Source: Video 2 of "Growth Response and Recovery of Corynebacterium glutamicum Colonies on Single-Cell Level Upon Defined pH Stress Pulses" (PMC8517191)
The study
The authors grow wild-type Corynebacterium glutamicum (ATCC 13032) in microfluidic chambers that hold cells in a single layer (80 × 90 µm, 750 nm high), switch the perfused medium between pH 7 and a stress pH for a set time, and follow single cells and colonies by live imaging.

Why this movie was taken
It is an example of one colony before, during and after a single 6 h pulse of pH 5. By the methods, cells first spend 4 h at pH 7, then receive the pulse, then return to pH 7; whether the printed clock starts with that 4 h period is not stated. One panel, phase contrast, 100× oil objective, 30 °C; cells look dark and there is no fluorescent marker. Images were taken every 10 min; the clock (h:min) runs from 00:00 to 22:10, and some frames are repeats. Scale bar 10 µm. The logo at top left is only a label.

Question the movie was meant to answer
How do individual cells elongate and divide before, during and after the pH 5 pulse, and how alike are cells of the same colony?

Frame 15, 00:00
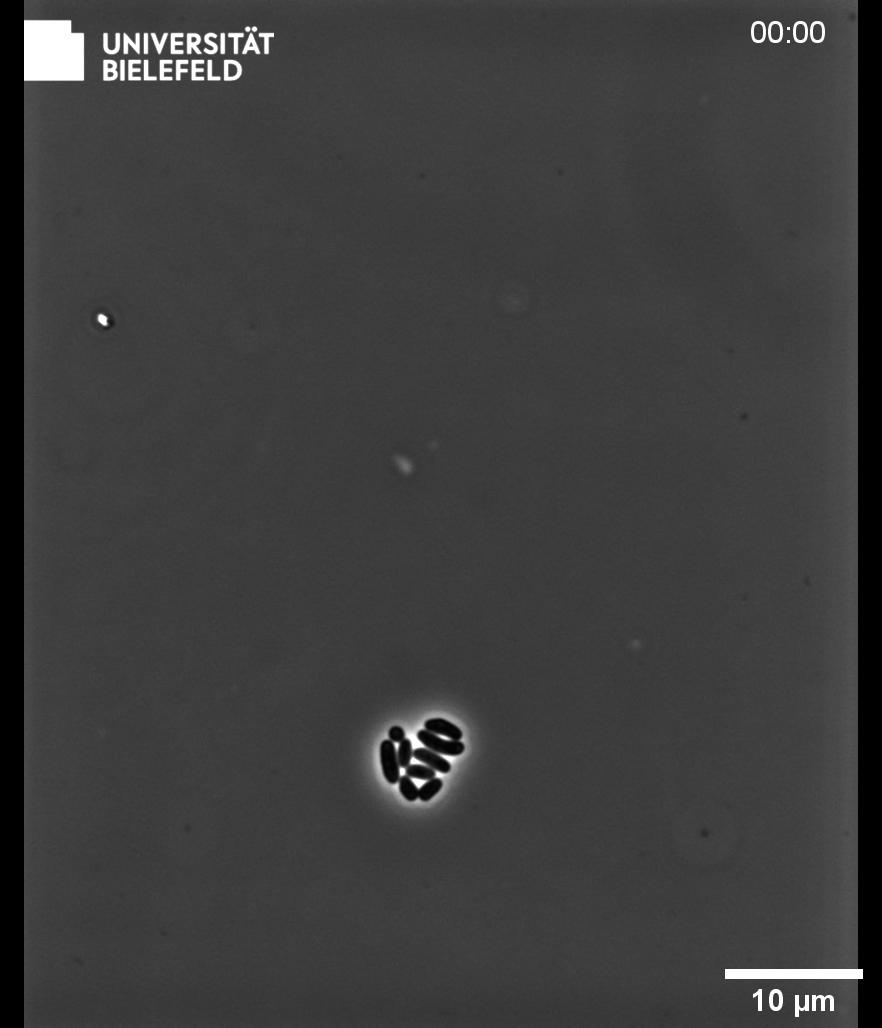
This is a small colony of *Corynebacterium glutamicum*, about nine cells probably descended from one or a few founders, kept in one layer by the shallow chamber while medium flows past. From other work, each rod builds new wall at its poles, where the scaffold protein DivIVA recruits the machinery for peptidoglycan, to which arabinogalactan and a mycolic acid outer layer are attached. FtsZ then directs a septum near midcell, and the daughters separate by a sudden snap that leaves them hinged in a V.

The cells hold their cytoplasm near neutral while external pH varies moderately, using proton export and potassium uptake to sustain the proton motive force. pH 5 probably exceeds that capacity, so the experiment asks whether elongation and division stop together, and whether sister cells stop and recover alike.

The colony looks healthy and unsynchronised: its uniformly dark, intact rods range from about 2 µm, as expected of newborns, to about 3.5 µm, as expected near division. Two short cells meeting end to end in a V suggest a recent snapping division. One cell is nearly round, perhaps a very short daughter or a tilted rod. The colony is presumably at pH 7, but a single frame cannot show its growth rate.

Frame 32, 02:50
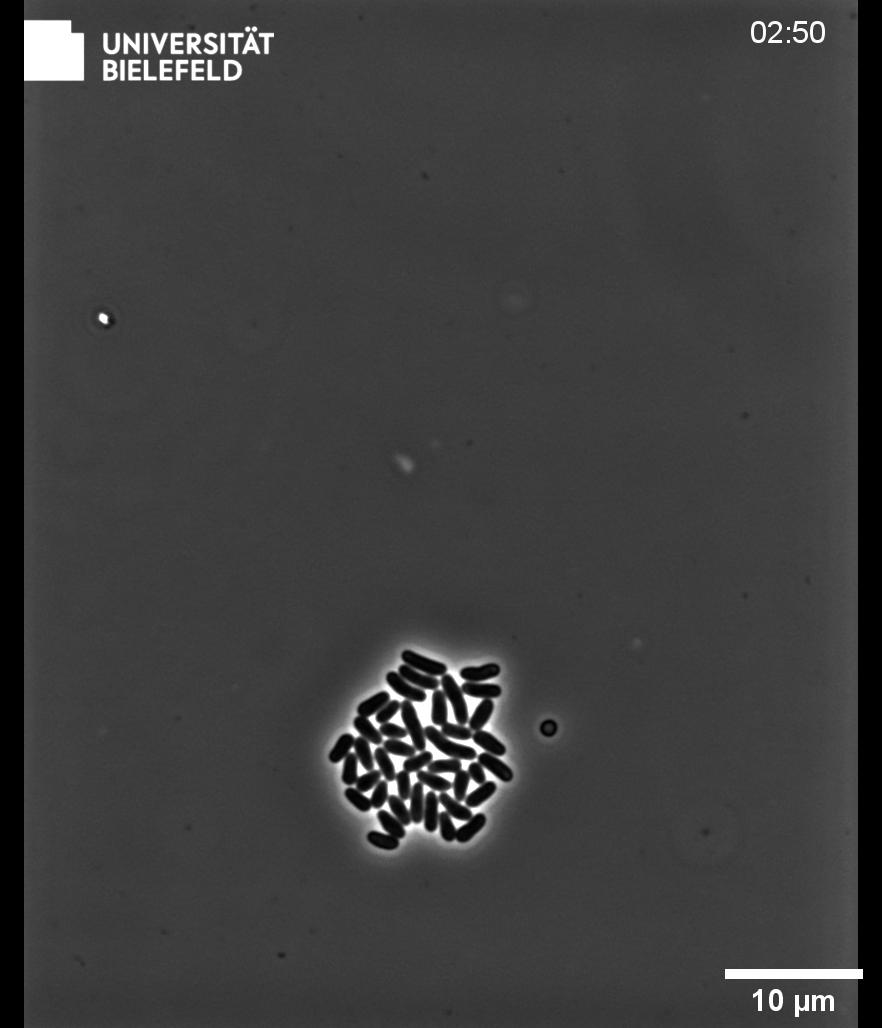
The colony is growing exponentially: about nine cells have become about forty, slightly more than two doublings in 170 min, or one every 75-85 min. The increase is steady, with about 16 cells at 01:00 and 30 at 02:20. That pace is typical of unstressed *C. glutamicum* at 30 °C, so this stretch is probably the pH 7 phase.

Elongation and division are balanced, because cell lengths still span roughly 2-3.5 µm while numbers quadruple. Short daughters lie beside long rods, and one peripheral rod is indented as if forming a septum, so the cells remain unsynchronised. Angled pairs keep appearing at the edge, consistent with snapping division, and growth inside the colony pushes neighbours outward in a single layer.

The nearly round cell leaves the colony between 00:10 and 00:20, exactly when a round body of the same size appears a few micrometres away, so it has probably detached rather than divided. It neither grows nor divides thereafter, and is probably inactive, although the jump itself falls between frames.

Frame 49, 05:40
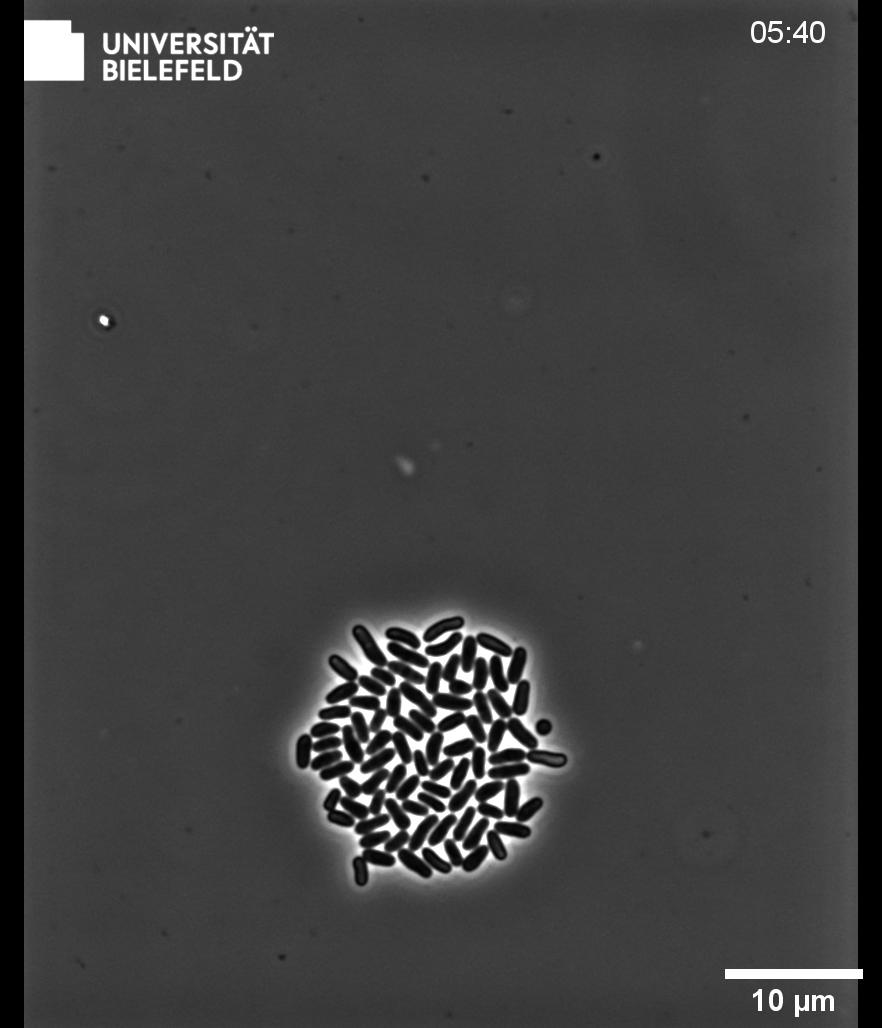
Most of the colony has stopped elongating and dividing. It kept its earlier pace, one doubling in about 80 min, until about 04:00 and then stopped within one or two frames at 85-90 cells. From 04:10 to 05:40 the median cell does not change in size, whereas another 90 min of growth would have about doubled it. The stop at 4 h fits the switch to pH 5, so the clock probably starts with the pH 7 phase. Starvation or crowding is less likely, since medium is perfused, most of the chamber is empty, and edge and centre stop alike.

Short and long rods are both held, so the arrest is not limited to one cell-cycle stage. Proton influx probably acidifies the cytoplasm and diverts energy to pH homeostasis, limiting wall synthesis and septation; in other work this species held its internal pH near 7.5 only between external pH 6 and 9, and acid also disturbed redox, iron and sulfur metabolism [PMC2807442].

Cells remain intact, but several edge rods turn paler inside, most clearly the one projecting beside the round body. They may be losing cytoplasmic density, although focus could contribute.

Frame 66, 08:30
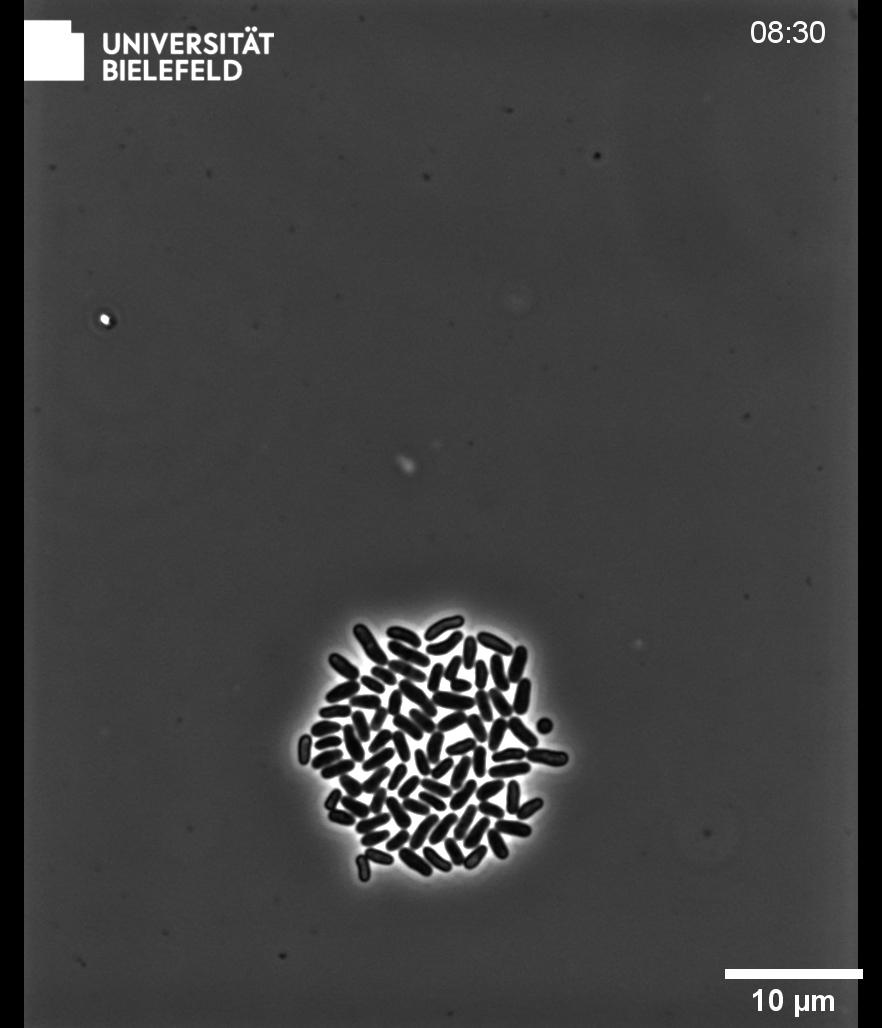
The colony stays largely arrested, but its cells are beginning to differ. Over another 170 min, enough for about two doublings at the earlier pace, the median rod does not enlarge and none visibly divides, so the block is sustained rather than a brief pause.

The arrest is not complete, however. A few interior rods keep growing very slowly: one becomes thicker and lengthens from about 2.7 to 2.9 µm, gaining about a quarter in area, and a neighbour gains about a seventh. Roughly one cell in five does the opposite and shrinks by a tenth or more. Individual cells therefore probably differ in how well they sustain pH homeostasis and wall synthesis in the same medium.

Some of the failing cells are conspicuous. The outermost rod on the side opposite the round body pales by 06:10 and stays pale; the inner neighbour of the rod beside the round body narrows by 07:00, and a rod on the lower edge pales by 08:30. Adjacent cells stay dark, which argues against focus alone. These cells have probably lost turgor and some cytoplasmic content, but without a viability dye, death remains a guess. The projecting rod beside the round body is dark again, so its earlier pallor was reversible or optical.

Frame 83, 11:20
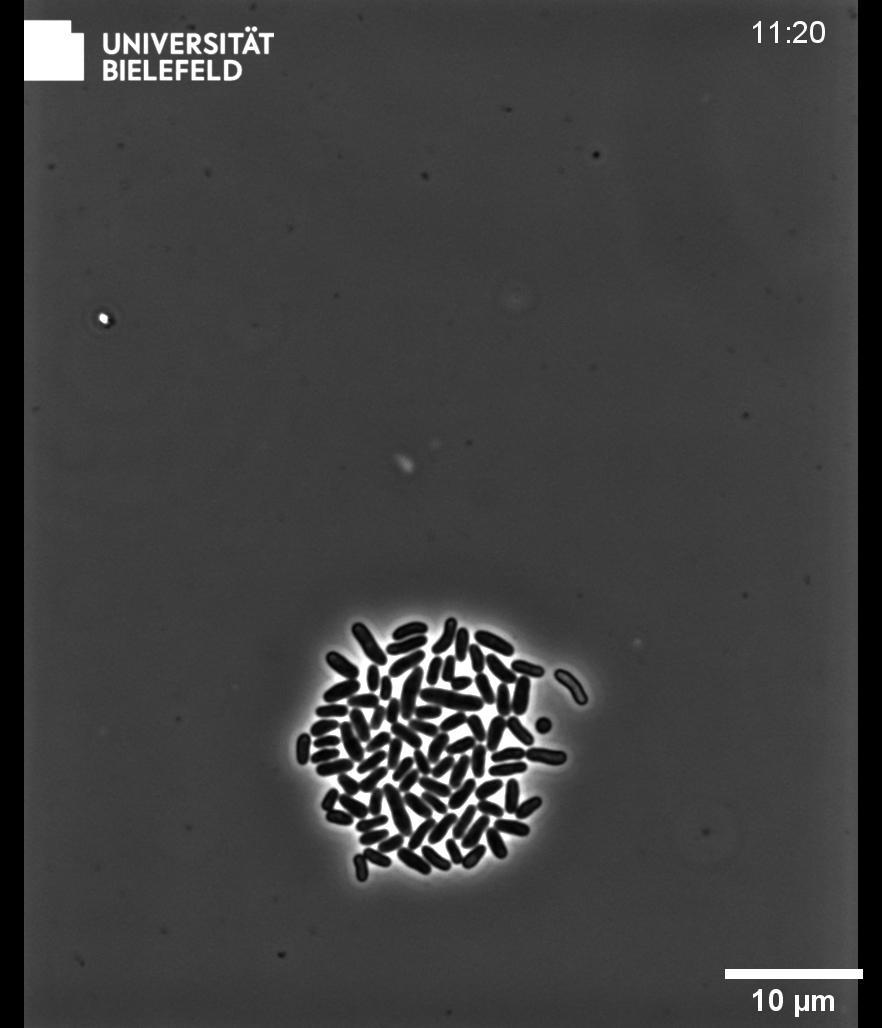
The colony begins to leave its arrest, but only a few cells lead. At 10:10 the whole colony darkens and swells slightly, by roughly 2-5%, which fits pH 7 medium arriving at 10:00 and the cells regaining volume, although the medium change itself could alter contrast. Several pale rods darken at the same time, so pallor did not mark lasting damage.

The leaders respond almost at once. A central rod that was already enlarging slowly under acid goes from about 3.0 µm at 10:00 to 3.2 µm at 10:20 and 4.4 µm at 11:20; its area now doubles in about two hours, against about twelve during the arrest. Two others, one beside it and one toward the lower edge, also grew slowly through the acid and now reach about 3.5 µm. These cells apparently kept their growth machinery working and needed little or no lag.

All but about eight of some 85 cells change little in the hour after 10:20 in the same medium, so recovery seems limited by each cell's internal state. The central leader exceeds the earlier division length of about 4 µm without dividing, suggesting that polar wall growth outruns septation. A pale, curved rod on the margin leaves its place between 11:10 and 11:20 as one of the same shape appears just outside, so it has probably been shed.

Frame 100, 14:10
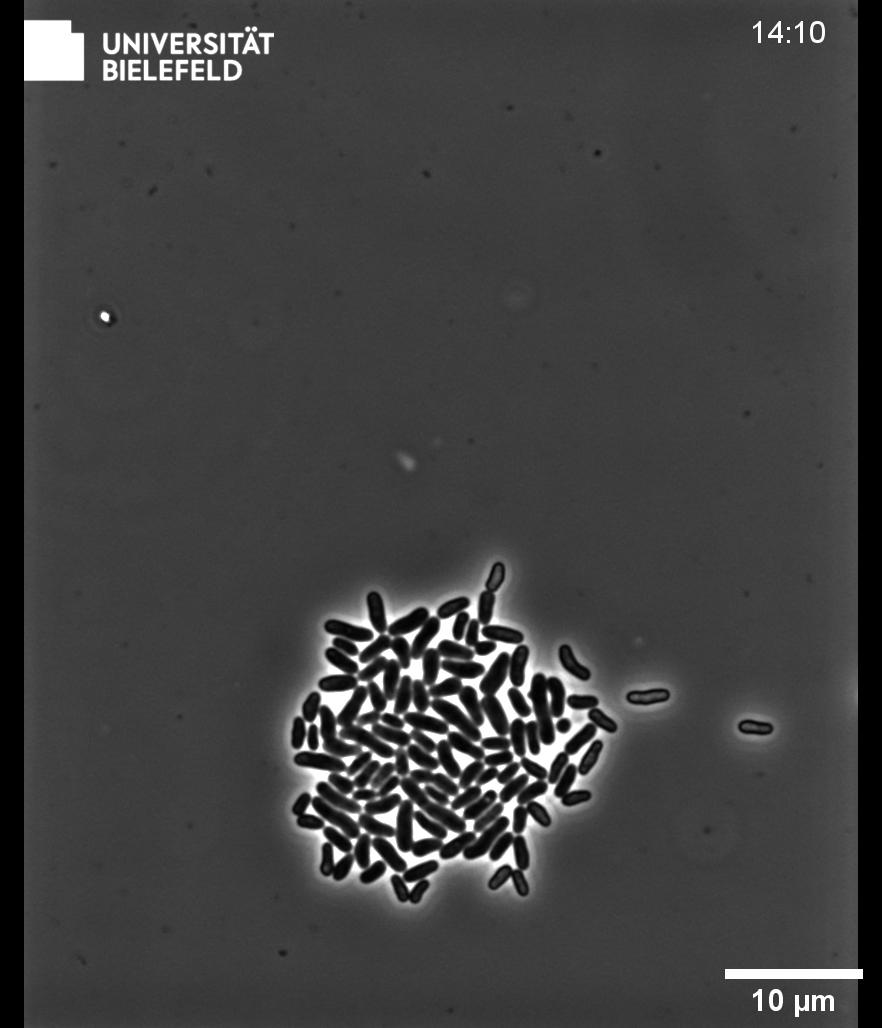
The colony regrows from a minority of its cells, with division following elongation in the leaders. The central leader reaches about 6 µm at 11:50 and 7 µm at 12:10, and by 12:20 a sharp V of two roughly 4 µm rods lies in its place; a short piece then separates from one arm by 12:40. Its neighbour reaches nearly 5 µm before splitting by 12:00, and the lower-edge leader splits at about 4 µm by 11:40. Polar wall growth therefore ran ahead of septation by different amounts, perhaps because FtsZ assembly or septal wall synthesis was slower to return.

Most other rods have not followed. Of the pre-recovery cells that can still be traced, about a third have enlarged by at least 40% with their progeny, while nearly 60% have changed by less than 15% four hours after the presumed return to pH 7. Before the arrest nearly every cell enlarged that much in only 90 min. The outline spreads from 12:40, but numbers reach only about 115-125, well short of the two doublings expected.

Pale rods of the upper margin disappear as similar ones turn up outside, so the colony is probably shedding non-growing cells, although some may drift in by flow. Counts at that edge are therefore not a measure of division.

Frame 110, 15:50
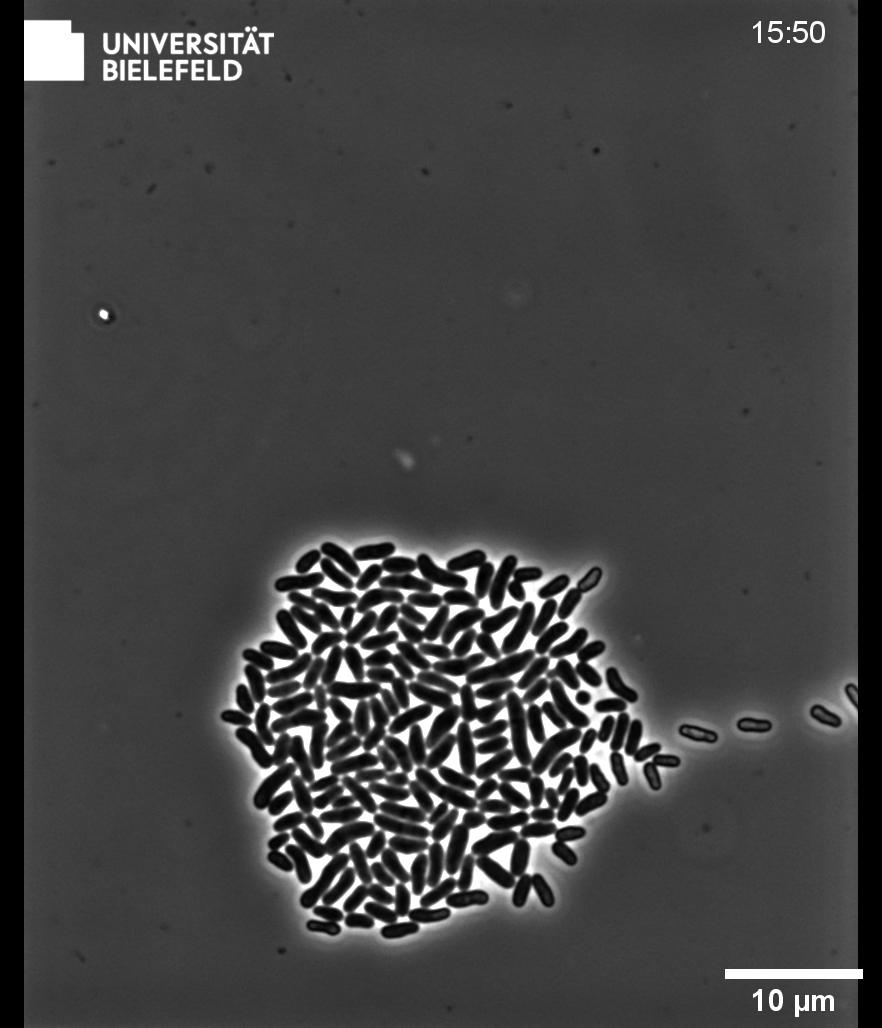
The colony now expands steadily, because the progeny of its resumed cells are beginning to outnumber cells that remain arrested. Its footprint grows to about 1.8 times its earlier area, and numbers rise from about 120 to roughly 200-220. That implies one doubling in about two hours, still slower than before the pulse. At 14:50 about half of the original cells that can still be traced had hardly changed in size, so the slow colony rate probably mixes fast and non-growing cells rather than showing uniformly slow growth.

Some of those cells stand out at the edge. A pale rod on the upper margin keeps its length of about 2 µm throughout while growing neighbours push it outward, and a cluster of slender rods near the small round cell changes little in length. Damage or lasting dormancy could explain this.

Among the growing rods, some still reach about 5 µm beside 2 µm cells, so septation probably still lags in part of the population.

Pale rods keep appearing outside the colony, including one isolated beyond the upper margin by 15:10, so shedding or movement by flow is likelier than division for at least some of them.

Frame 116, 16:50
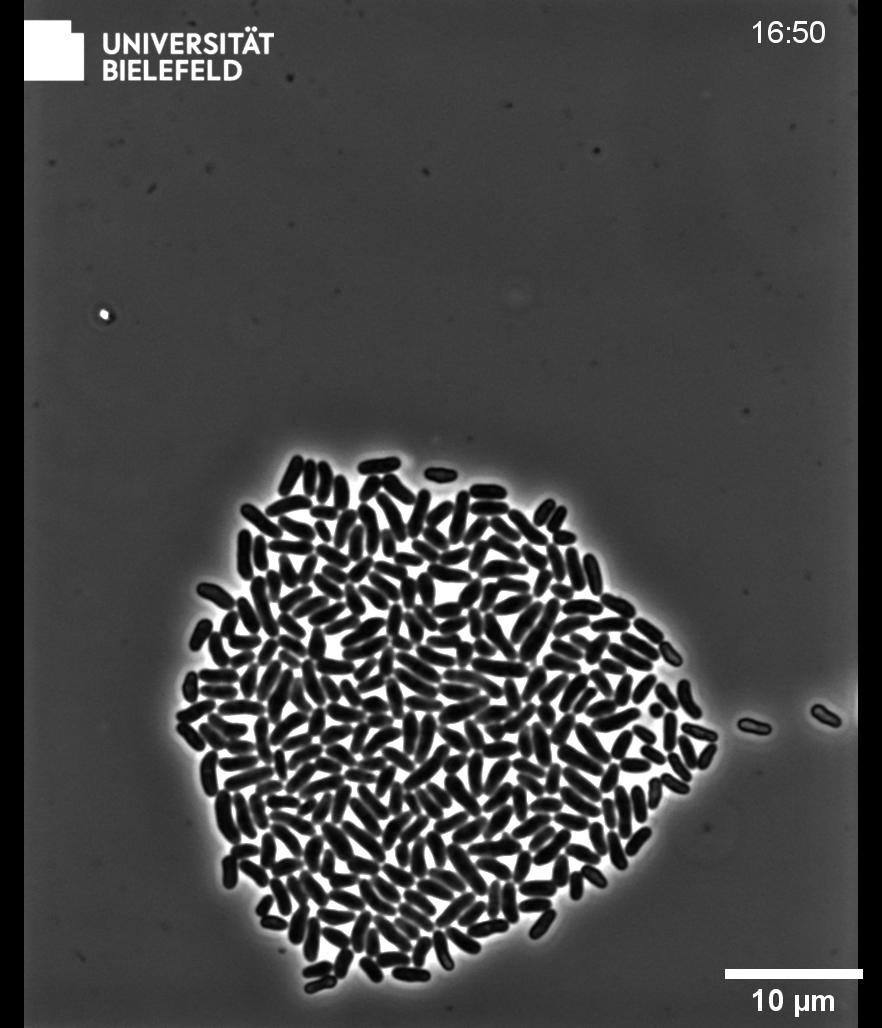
The colony is approaching its pre-pulse pace. Its footprint grows 1.6-1.7-fold in an hour and numbers rise from roughly 200-220 to perhaps 320-350, implying a doubling every 85-90 min, close to the original 80 min. Much of this gain is probably dilution: fast-growing progeny make up an ever larger share, while cells that stayed arrested add nothing, so the colony's rate can recover without every cell recovering.

Septation is catching up in most rods, which now span about 2-4 µm. One long, thick central rod still lags: it reaches nearly 6 µm at 16:10, bends sharply at 16:20-16:30 beside a gap, and by 16:40 two separate rods lie in its place, consistent with late snapping. It appears to descend from one arm of the first leader, so thickness and late septation seem to persist in that lineage.

Non-growing cells persist. Two slender rods outside the colony keep their positions and lengths, while the expanding front reaches a third, also unchanged. The small round cell is pushed outward without growing.

The pale upper-margin rod cannot be traced reliably after 16:10, so lasting dormancy there is unproven.

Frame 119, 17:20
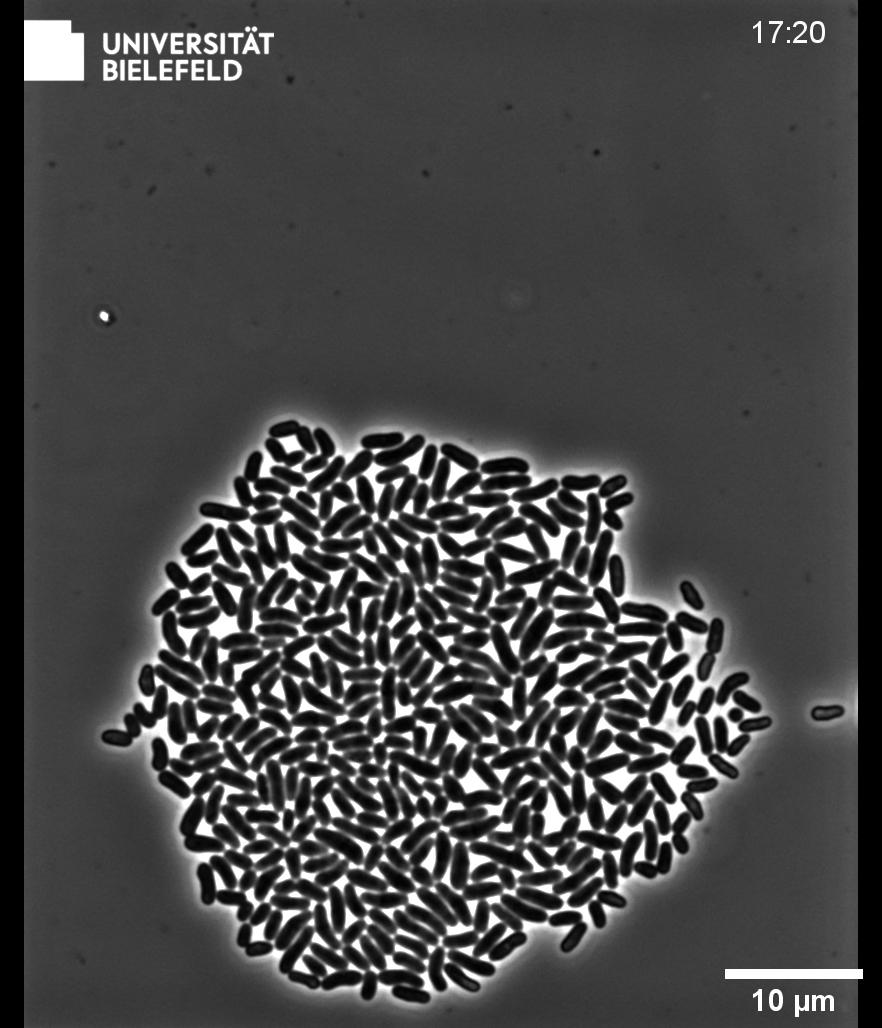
The colony keeps growing exponentially at about its pre-pulse rate. Its footprint expands roughly 1.3-fold in 30 min, a doubling every 80-85 min, and numbers rise from about 350 to perhaps 450. Because area and number increase together and most rods still span about 2-4 µm, elongation and division remain balanced. That supports real recovery rather than a brief catch-up burst.

Growth throughout the monolayer now drives mechanical rearrangement at its edge. The cluster around the small round cell is pushed outward and loosens by 17:00, a notch deepens beside it, and a short file of rods juts from the opposite edge only between 17:10 and 17:20. Such sudden shifts probably release pressure built up by elongating and snapping neighbours, rather than showing locally faster growth.

Inactive cells are passively carried or engulfed: the round cell moves outward at the same size, and the front reaches the nearer slender outside rod. The farther one turns slightly but does not lengthen, so either lasting damage or dormancy remains possible.

